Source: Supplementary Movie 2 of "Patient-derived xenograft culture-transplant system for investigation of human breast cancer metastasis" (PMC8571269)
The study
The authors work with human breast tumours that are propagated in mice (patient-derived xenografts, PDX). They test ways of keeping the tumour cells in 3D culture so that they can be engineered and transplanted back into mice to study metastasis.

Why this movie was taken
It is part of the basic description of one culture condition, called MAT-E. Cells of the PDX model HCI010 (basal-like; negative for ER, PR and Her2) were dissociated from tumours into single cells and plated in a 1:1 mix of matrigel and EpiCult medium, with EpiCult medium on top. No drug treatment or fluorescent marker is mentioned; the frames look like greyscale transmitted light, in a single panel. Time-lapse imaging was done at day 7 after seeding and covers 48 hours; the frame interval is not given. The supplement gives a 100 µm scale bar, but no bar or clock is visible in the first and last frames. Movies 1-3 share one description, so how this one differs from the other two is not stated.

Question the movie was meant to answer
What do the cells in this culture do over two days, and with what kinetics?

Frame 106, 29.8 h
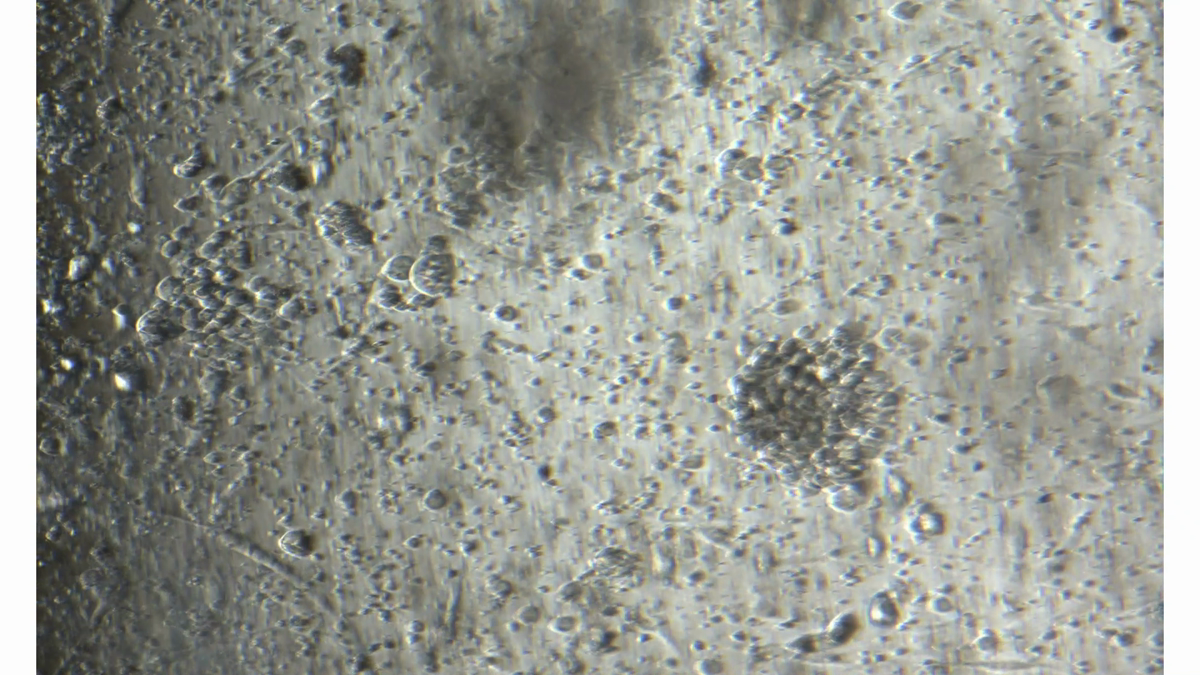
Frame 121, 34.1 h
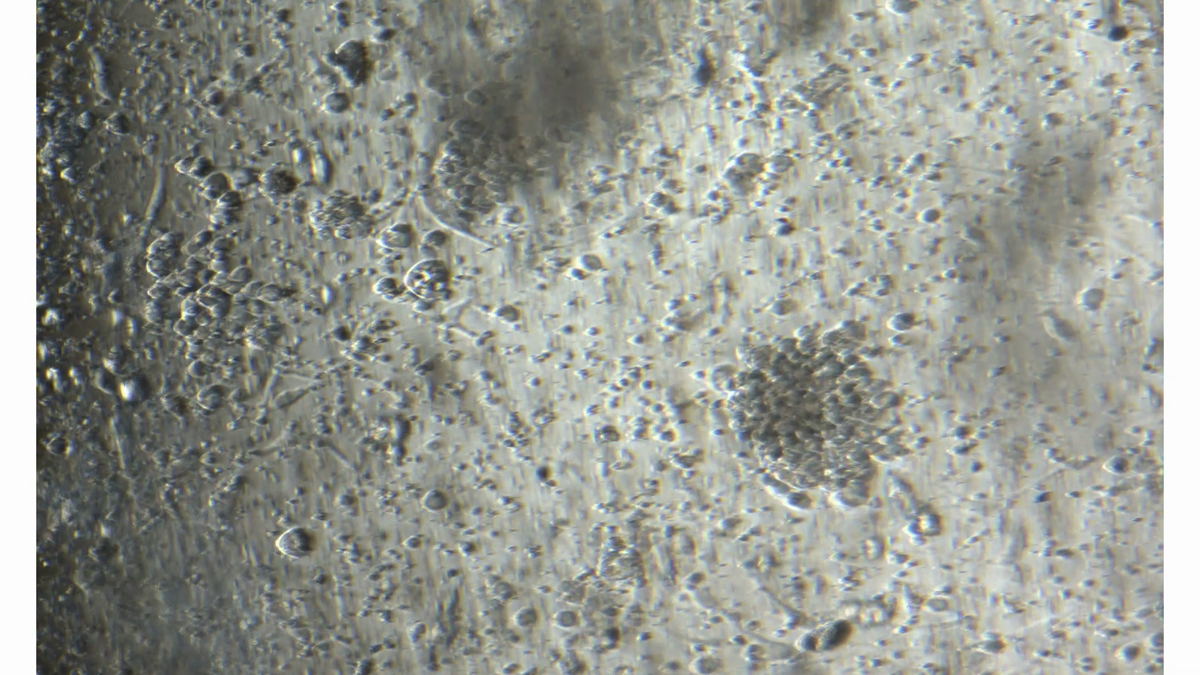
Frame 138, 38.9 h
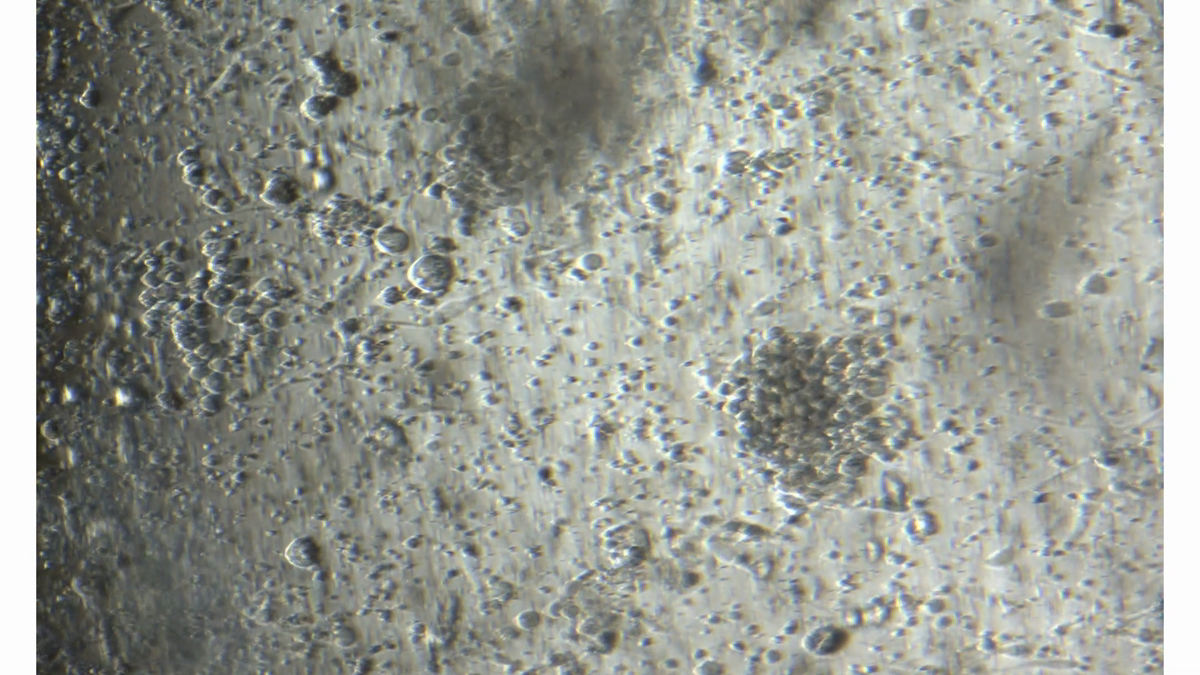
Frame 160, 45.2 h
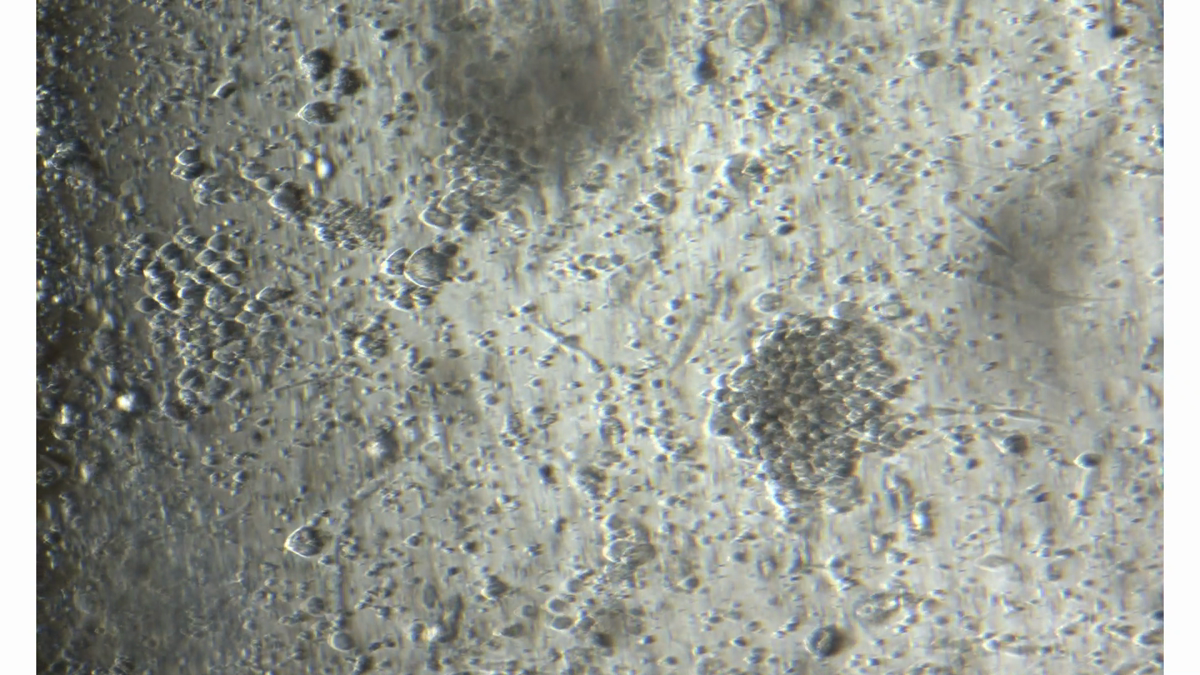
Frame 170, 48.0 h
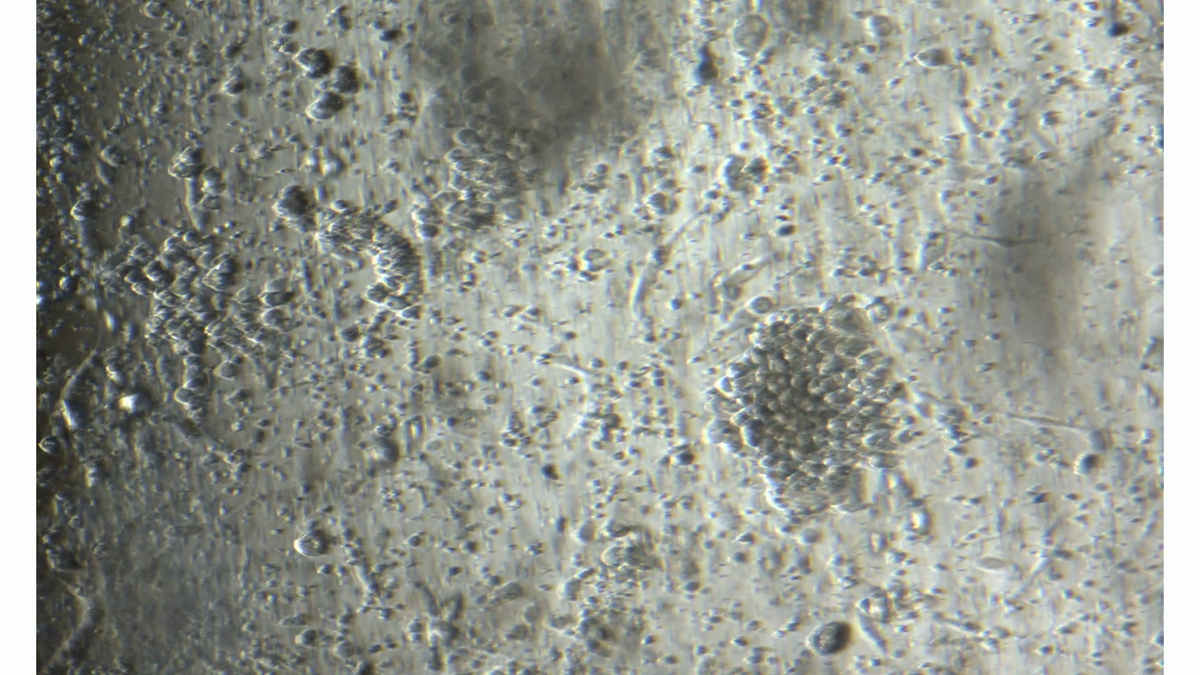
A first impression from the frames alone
A rounded cell travels without becoming a spindle. Seen: from about 35.5 to 38.9 h the pair lies side by side. By 40.9-42.3 h the upper cell lies above the other, having moved roughly two of its own diameters, while the lower cell and nearby debris hardly move. It looks smooth and rounded in every sampled frame. The notes called this state a migratory pause, but this displacement argues against that. Inference: rounded, amoeboid-like movement, which is known in other tumour cells in 3D and is often driven by contractility, would explain it. A brief elongation between sampled frames, or transport by the gel, is possible.

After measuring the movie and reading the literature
A rounded tumour-culture cell creeps, briefly flattening
A cell in the gel moved about two of its own widths in a mostly compact shape, but it had been stretched out less than three hours earlier and flattened again in mid-move, so this looks like a compact phase of an ordinary shape-shifting cell, and the film cannot say what drives it.

The tests that would decide the first reader's mechanism, ROCK and protease inhibition, a human marker and a z-stack, cannot be run on this film. Whether the movement is amoeboid is therefore untested.

The displacement is real. The upper cell, about 20 px wide, moved 25 px over frames 126-139 and 26 px over 138-142, against frame drift of 0.5 px or less and a median speck displacement of 1.2 px. A compact cell here need not be paused; that part of the claim stands.

'Without becoming a spindle' holds only narrowly. The outline was compact (aspect ratio 1.08-1.67) in 14 of 14 frames from 126 to 139, but reached 2.54 and 2.19 at frames 142-143, between the stills the first reader saw. Both cells had been stretched with processes at frames 110-116, and the lower one until 124. From frame 143 a second profile appears and focus is lost, so the final position is not securely the same cell.

Compact movers recur: with this cell I count 4, in 2 of 3 movies, from this cell plus 3 of 12 viewed candidates. None was convincing in Movie 1. All movies are the same culture, so this shows recurrence, not specificity.

A speck beside the cell was drawn about 10 px towards it and returned about 6 px. It was the only one of 583 in that window to do so, which suggested traction. Two further tests weaken this. The same behaviour appears in 10 of 3,816 speck-windows of this movie and 6 of 5,677 in Movie 3, and in 0 of 16 specks near the three other compact movers. It remains a single-event lead and does not decide between adhesive and low-adhesion movement.

The best account is descriptive: a compact, still motile phase of a shape-switching cell (about 0.65). Amoeboid movement and a projection effect remain possible.

The source paper uses these movies only for sphere growth; neither the text passages found nor Fig. 1 and Supp. Fig. 1 treat single-cell movement. The nearest paper opened, PMC4221723, already reports round MDA-MB-231 cells moving actively in basement-membrane gel and switching to spindles within hours; PMC8516896 quantifies such switching in collagen. What is left is a PDX example of known behaviour.

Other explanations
1. Low-adhesion, contractility-driven amoeboid migration (first reader). Tests needed: ROCK and protease inhibitors and bleb-scale or actin imaging; none can be run on this film. For: compact outline in 14 of 14 frames f126-139. Against: flattening at f142-143; one speck pulled and released, weak evidence. About 0.15-0.2, not excluded.
2. Projection: a spindle or flat cell seen end-on or moving through focus. For: contrast falls after f139 and the profile is hazy from f144. Against: sharp compact outlines for 14 frames. Needs a z-stack, unavailable. About 0.15.
3. Division or identity swap at f143. For: two profiles where there was one. Against: the next possible position of the second is about 40 px off one frame later; the pair had been compact for hours. Cannot explain f126-142. Under 0.05 for the whole move.
4. Gel transport or stage drift. Against: frame shift 0.5 px or less, 90th percentile speck displacement 4.2 px against 25-26 px. Effectively excluded for f126-142.
5. Mouse stromal or immune cell. Not testable without a human marker: HCI010 cultures are 98.8% human, but motile singles could be enriched for the rest. Independent of the shape question.

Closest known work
Nearest: PMC4221723 (opened in part): MDA-MB-231 triple-negative breast cancer cells in Geltrex; round cells 'also move very actively as single cells', and round and spindle shapes interchange within hours. Same phenomenon, nearly the same gel; a cell line, not PDX cells. What is left as new is only the PDX example.
PMC8516896 (opened in part): MDA-MB-231 in collagen; amoeboid and mesenchymal shape classes interconvert, Rho/ROCK controlled; the amoeboid class diffuses about three-fold less. Different matrix, classified by fluorescence.
PMC11327030 (opened in part): MDA-MB-231 become rounded with bleb-like extensions in 6 mg/mL collagen. Stiffer, different matrix.
PMC3316584 (not opened, abstract opening only): traction of invading cells measured from beads in 3D; a method lead.

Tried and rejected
The gel-pull reading, which I had leaned on: the repeat tests did not support it, so it is kept only as a weak lead. Whether the 15 other out-and-back specks also had a cell beside them was not checked. Strict automatic tracking recovered only the first half of this move, so its absences mean nothing. Looser tracking had many linking errors; its percentiles are not used. Frame-blend test was not decisive for f143. First speck matching locked onto wrong objects early and was replaced by centroid tracking. Checks returned nothing. No micrometre speeds: no scale bar in the movie.

